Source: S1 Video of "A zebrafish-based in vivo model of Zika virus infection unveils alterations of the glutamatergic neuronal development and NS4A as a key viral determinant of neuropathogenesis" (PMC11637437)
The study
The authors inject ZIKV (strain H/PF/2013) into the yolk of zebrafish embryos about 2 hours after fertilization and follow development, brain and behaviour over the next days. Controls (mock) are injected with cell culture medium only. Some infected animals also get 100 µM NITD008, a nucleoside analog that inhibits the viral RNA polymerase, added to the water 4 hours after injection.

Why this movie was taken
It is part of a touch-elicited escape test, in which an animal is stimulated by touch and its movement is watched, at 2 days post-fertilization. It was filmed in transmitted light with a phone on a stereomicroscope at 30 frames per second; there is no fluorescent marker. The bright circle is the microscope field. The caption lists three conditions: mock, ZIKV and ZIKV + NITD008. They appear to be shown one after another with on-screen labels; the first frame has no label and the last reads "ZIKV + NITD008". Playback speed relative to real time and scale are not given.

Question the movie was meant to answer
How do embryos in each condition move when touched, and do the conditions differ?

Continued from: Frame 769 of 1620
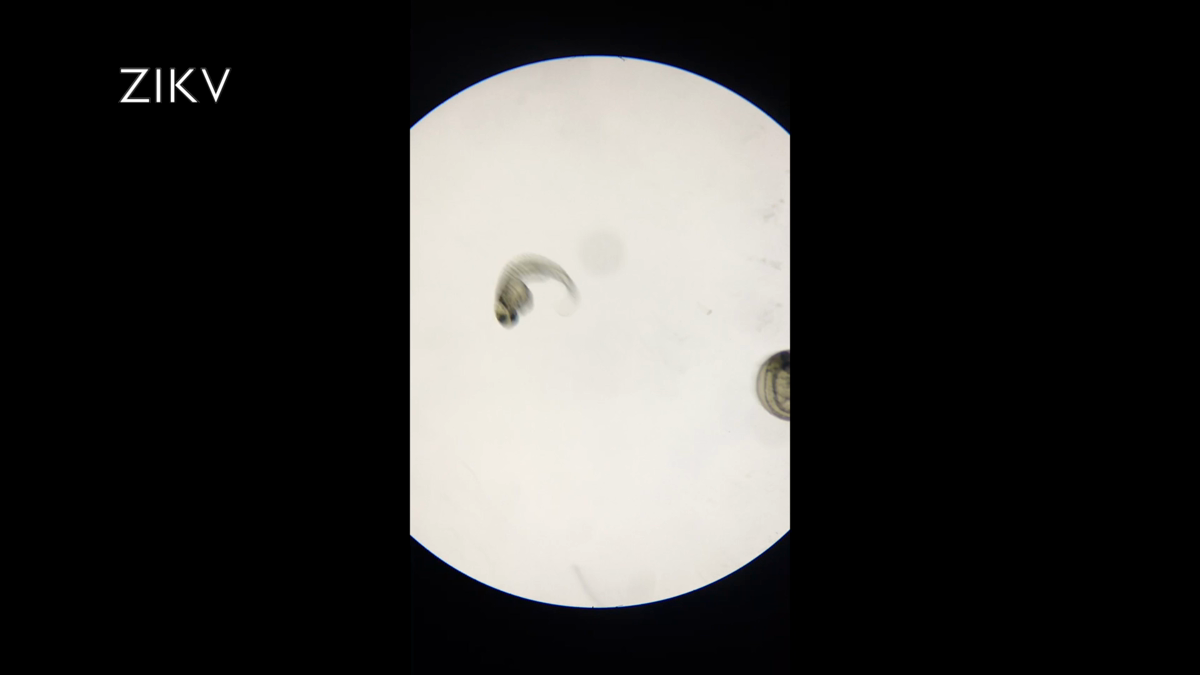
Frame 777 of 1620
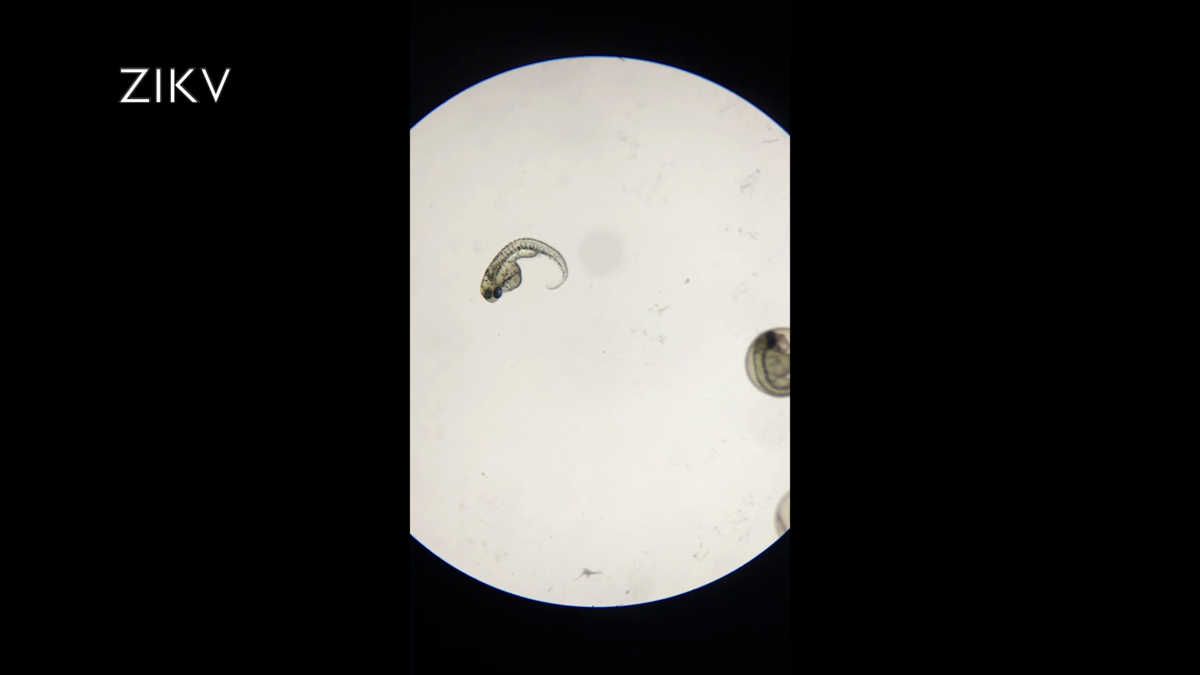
The curved ZIKV embryo's brief movement ends without a swim. Within 8 frames (about 0.27 s if playback is real time) its body is sharp again in nearly the same comma pose and orientation, and it has gained no clear distance from its unhatched neighbour. Its change of place is shared with that neighbour and the debris, so the dish moved. The earlier pivot is therefore better read as passive rocking in a jolted dish, with at most a brief twitch.

The return to one posture further supports a fixed curve in the axis over sustained muscle contraction. Segment-like striping, rows of melanophores and dark eyes suggest that segmentation and pigment cell development went ahead, so the defect looks more like failed straightening than general arrest, though its cause is unknown.

No probe or contact is seen, so the missing escape is not a failed response. A second encapsulated embryo enters view, but too few animals are shown to compare hatching.

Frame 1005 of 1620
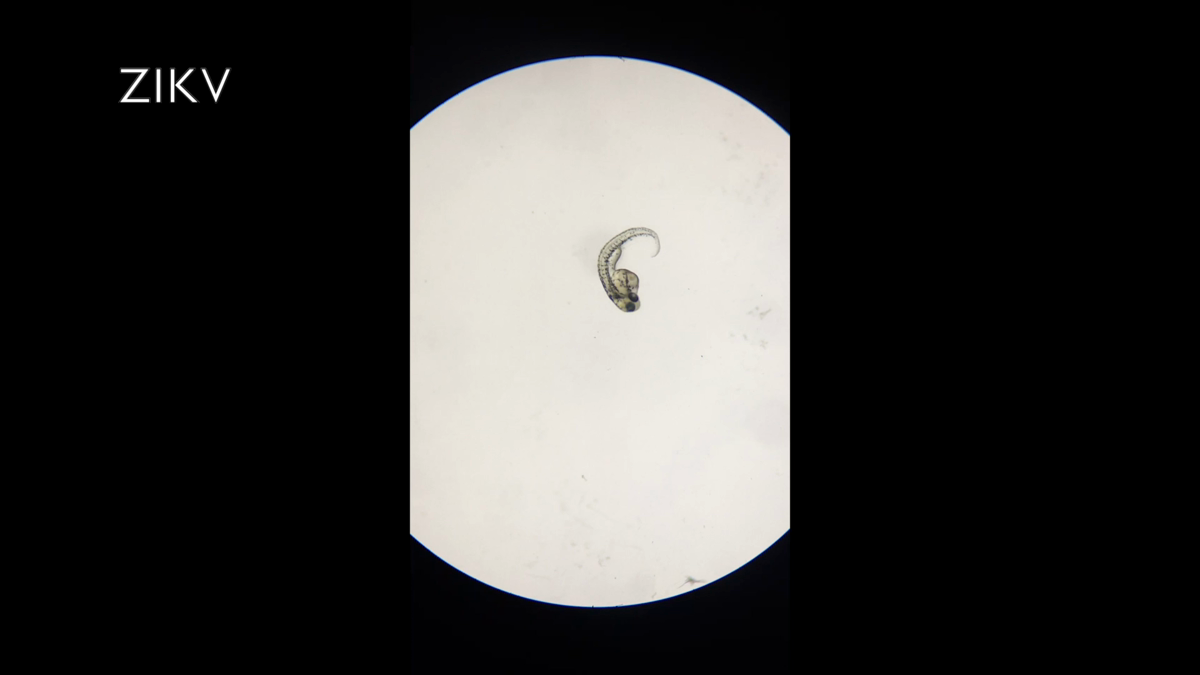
The curved ZIKV embryo swims, but the swim only spins it on the spot. It first lies still through two jolts of the dish, each with a passing shadow, and no turn follows them directly. Then, with the debris at rest, its tail blurs and the whole fish rotates steadily in one direction, through a full turn plus roughly another 60°, in about 39 frames (1.3 s if playback is real time). It ends only about a tenth of a body length from where it began, and then rests. A mock fish covered more than a body length in 0.1 s.

Passive rocking cannot explain this, so spinal motor output and axial muscle work. This is the second ZIKV animal to circle instead of travelling. Its comma shape opens and closes only slightly during the spin and is the same afterwards, which further supports a malformed axis. A bent body probably turns tail force into rotation, although weak or one-sided motor drive could add to this.

The swim starts about 0.7 s or more after the last shadow has cleared and no probe is visible, so it may be spontaneous; touch remains untested.

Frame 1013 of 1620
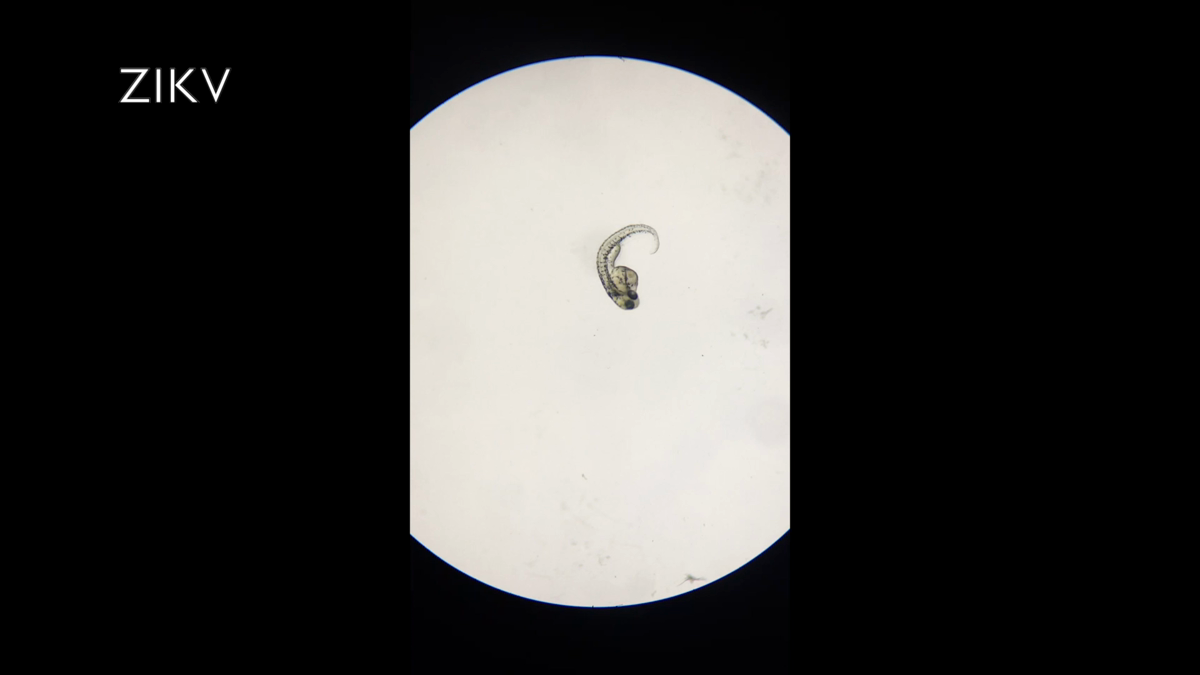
The curved ZIKV embryo has not moved actively: its head, trunk and tail stay sharp and keep the same comma shape and heading over these 8 frames (about 0.27 s if playback is real time). It shifts very slightly as one unit, and a small speck near its head shifts about as much while debris farther away barely moves. Local water drift therefore explains the shift better than muscle force.

Its turning bout has thus ended without becoming a swim, and the axis has not straightened during the rest that followed. This adds a little to the case for a fixed malformation. Quiet between bouts is not itself a deficit, since mock embryos also rested motionless. No probe is visible near the fish, so this interval does not show whether touch can still excite its sensory neurons.

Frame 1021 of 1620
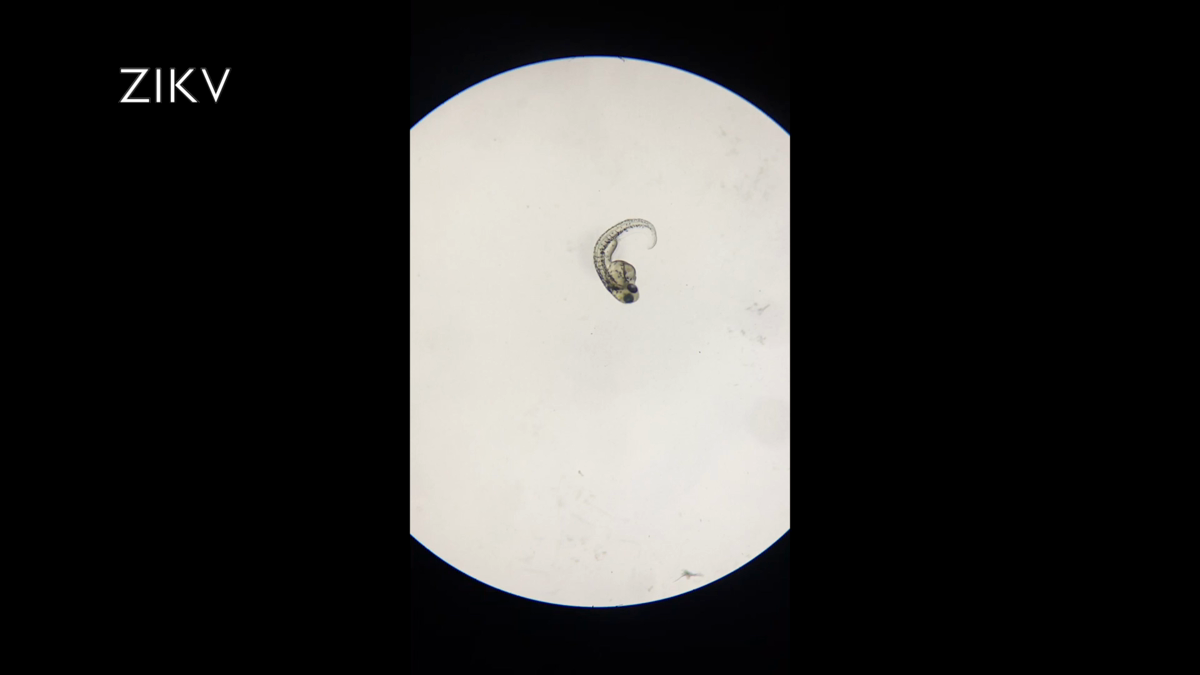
The curved ZIKV embryo is jolted with its dish but adds no visible swimming of its own. Its whole body jumps within one frame while the surrounding debris streaks and shifts in much the same direction, and both then settle back together. The embryo ends with nearly the same heading and comma shape, and its small net shift is largely shared with the debris.

Its tail blurs more than its head during the jolt, probably because the light tail swings or lags passively. Uneven blur alone is therefore weak evidence for muscle contraction. The earlier tail activity remains better supported, because the debris was then sharp and the fish turned afterwards.

No escape follows within about 0.2 s of the jolt (if playback is real time). From other work, startle to sound or vibration through inner-ear hair cells becomes reliable only later, so this silence is not a deficit. No probe contact is visible, so touch sensation remains untested here.

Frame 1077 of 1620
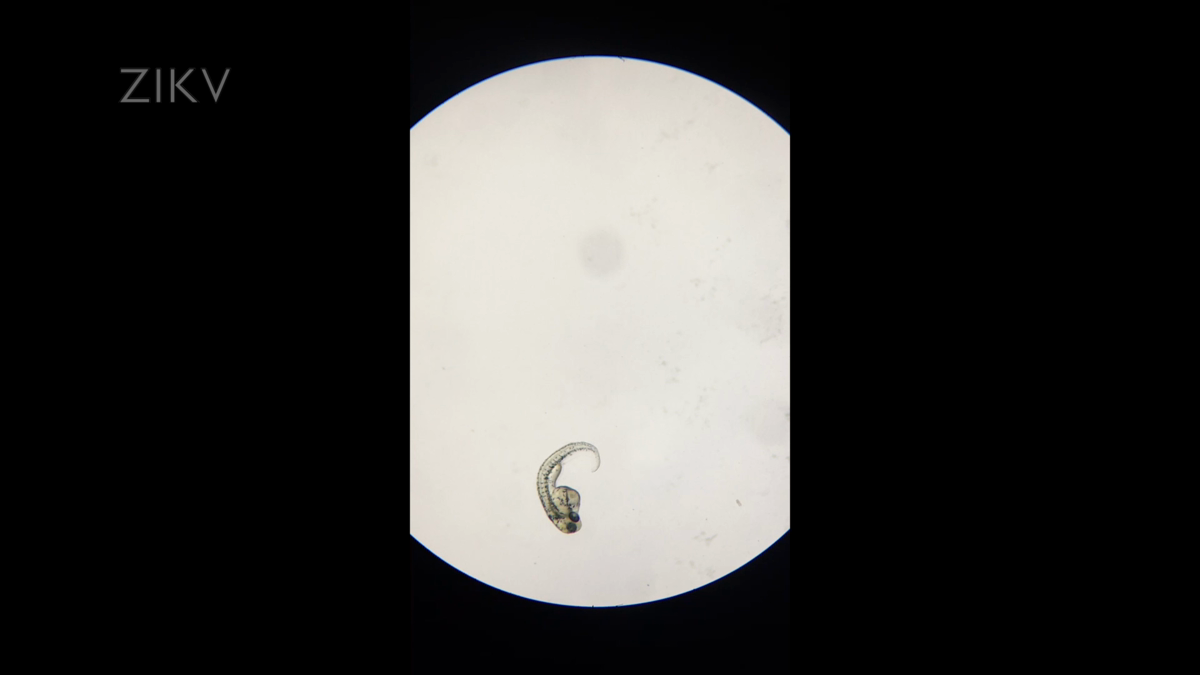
The curved ZIKV embryo is carried with its dish and shows no swimming of its own. It seems to cover more than a body length, but specks and debris shift by the same distance in the same direction, fastest in the middle of the interval, and everything stops together. Its heading and comma shape stay the same throughout, then for at least 9 more frames (0.3 s if playback is real time). The lack of any visible bend under this handling adds slightly to the case for a fixed axial defect.

The fading label suggests the ZIKV sequence is ending. This animal's muscles could turn it, yet no sampled moment shows it swimming away as touched mock embryos apparently did. Axis deformity, weak or poorly patterned spinal drive, and impaired touch sensing all remain possible, since no probe contact was seen here. If blocking viral RNA synthesis with NITD008 restores both straight bodies and escape, replication would be implicated, but that alone would not separate neural from mechanical causes.

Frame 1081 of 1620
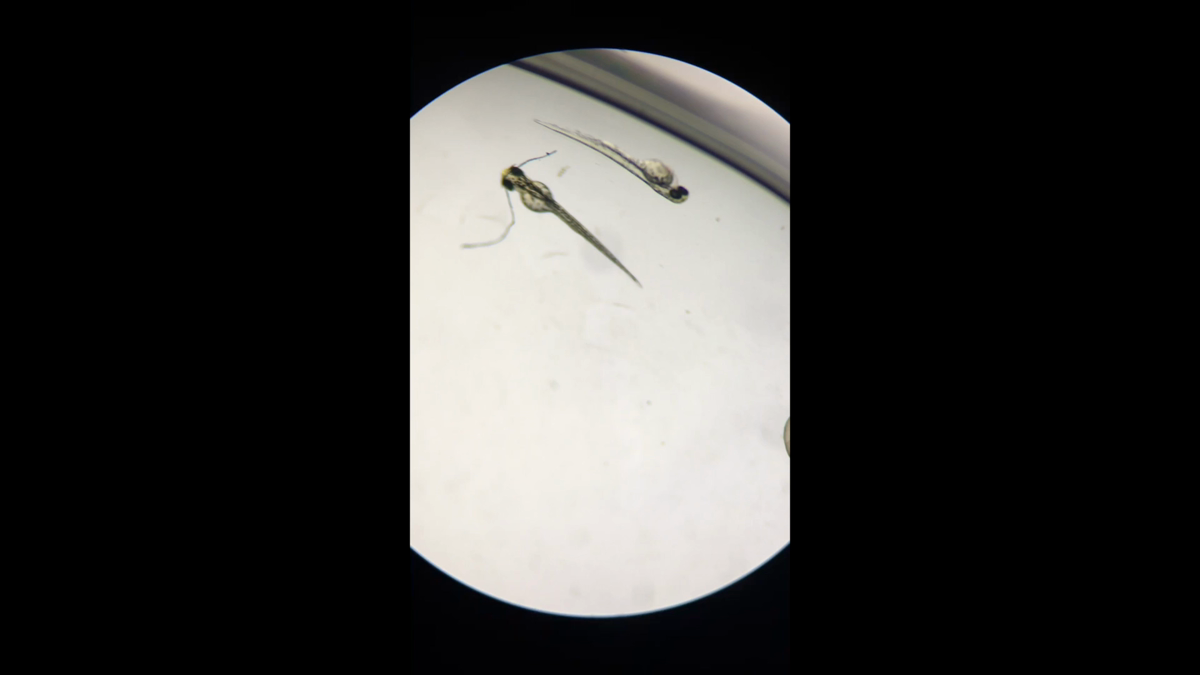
The recording cuts to different animals, probably the ZIKV + NITD008 group by caption order, although no label is shown yet. The two hatched embryos have nearly straight bodies: one, seen from above, has a straight axis and paired eyes, while the other, lying on its side by the dish wall, bows only gently. Neither resembles the comma-shaped ZIKV embryo, and both look more like the mock fish.

If these are treated animals, their shape fits the idea that viral replication causes the axial defect. From other work, NITD008 is converted in cells to a triphosphate that viral polymerase inserts into RNA, stopping the chain. Added about 6 hours after fertilization, it would act before most of the axis and brain form. Two animals could still reflect natural variation or selection.

A straight trunk should allow better thrust, but touch responses remain untested. The filaments beside one head are probably fibres, which could hinder swimming if attached.

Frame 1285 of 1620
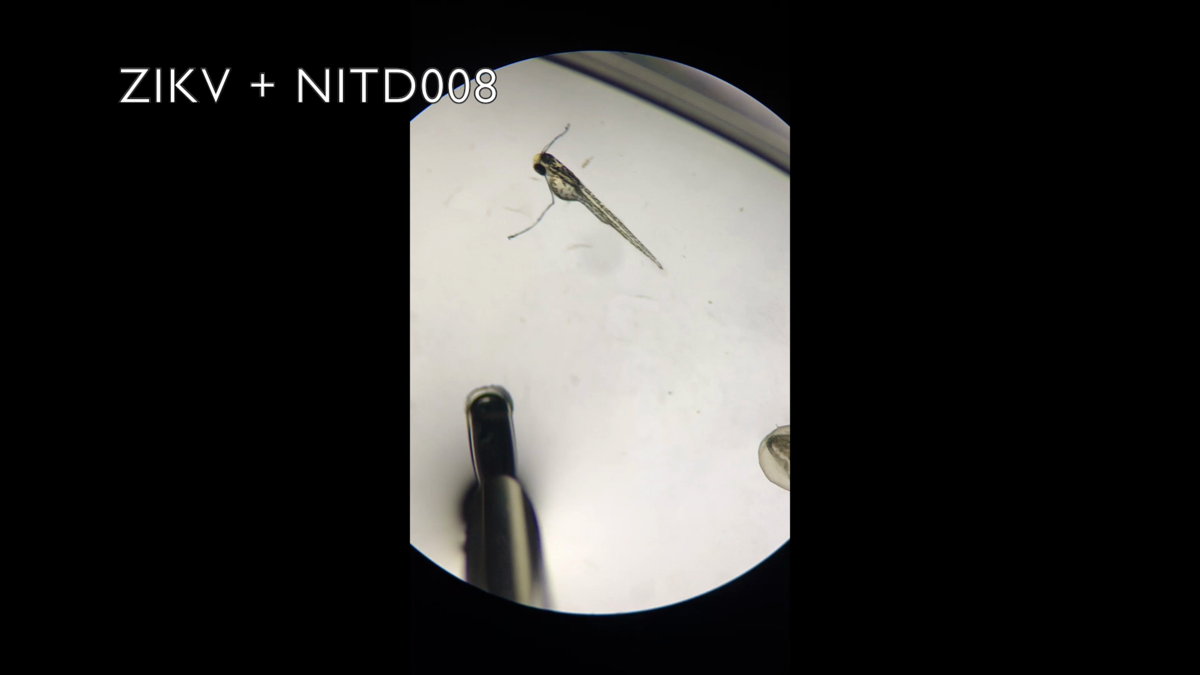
The wall embryo, now confirmed by the label as ZIKV + NITD008, swims away along the dish wall. It lay still for about 2.6 s if playback is real time, then its tail blurred into beats and it moved headfirst by about 0.7 body length in 0.2 s, leaving the field within about 0.4 s. Its neighbour and the debris held their places, which argues against a current. Its spinal circuits and muscle therefore produce real forward thrust, unlike the circling of both ZIKV embryos. No probe is in view, and it appears only about 3 s later, so the bout was probably spontaneous and is not evidence about touch.

The remaining embryo keeps its heading but rolls from a dorsal view toward its side, so the yolk bulges laterally. Without an inflated swim bladder at this age, tipping over is not a deficit. The filaments travel with its head, so they may be attached and could add drag. The probe has now come into focus but is well short of its body, leaving its touch response untested.

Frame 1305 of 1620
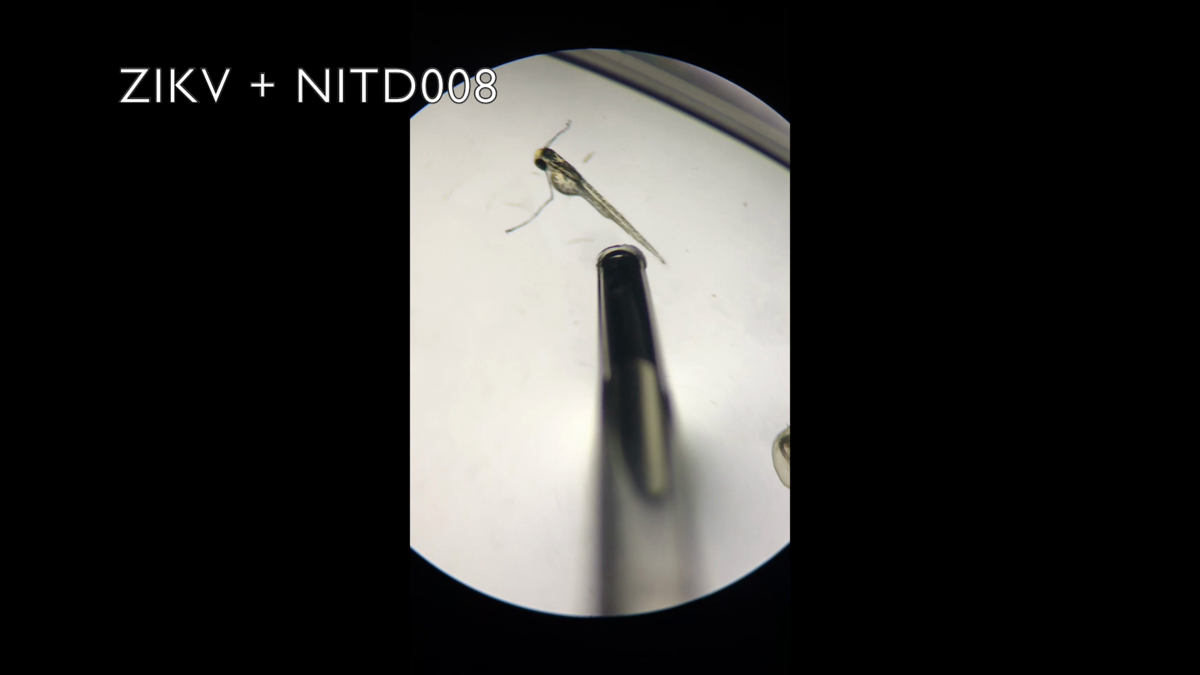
The ZIKV + NITD008 embryo's escape circuit stays silent as the probe closes on its tail. Over 20 frames (about 0.7 s if playback is real time) its trunk and tail remain straight and sharp, and its small shift closely matches that of nearby debris, so the dish moved and no muscle contraction is visible. The probe tip now lies right beside the distal tail, but contact is not clear.

Silence up to this point is not a deficit. The mock fish at the wall also tolerated a close probe, then vanished, presumably after firmer contact. The encapsulated embryo shifts more than the debris, so the probe is probably pushing water; if that flow also reaches the tail, it has not been enough to trigger an escape. Tail Rohon-Beard neurons have probably not yet been driven strongly enough to recruit the spinal and hindbrain circuits. Movement in the next moments would be the first good evidence of a touch response in this group.

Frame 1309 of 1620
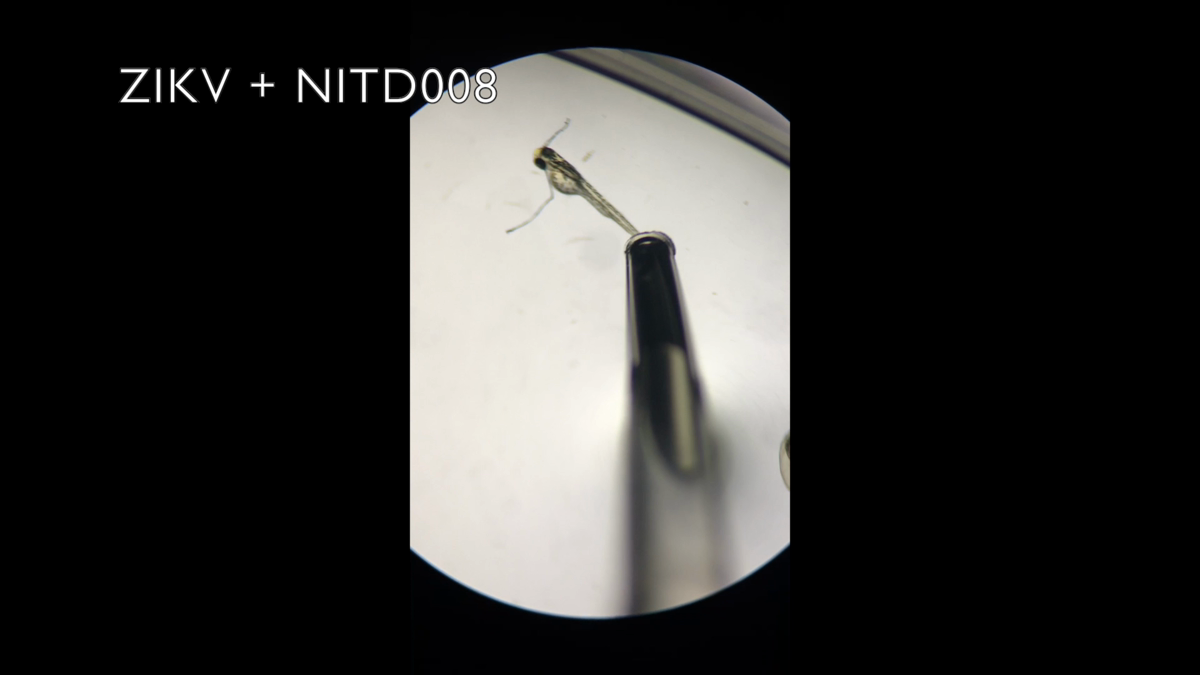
The ZIKV + NITD008 embryo still shows no escape, even though the probe has slid across its distal tail. Over these four frames (about 0.13 s if playback is real time), its head, yolk and visible trunk keep their position and straight line, so no large axial contraction has reached the uncovered body. The tail tip is hidden behind the probe, where a small bend would go unseen.

From other work, a touched embryo at this age usually begins its bend within tens of milliseconds. Either contact is very recent, or the probe is passing above the tail without pressing the skin endings of its Rohon-Beard neurons. Both tip and fish look fairly sharp, so they are close in depth, but contact remains unproven. The mock wall embryo also stayed still under an overlapping probe for at least 12 frames before it vanished, so this brief silence does not yet indicate lost touch sensitivity.

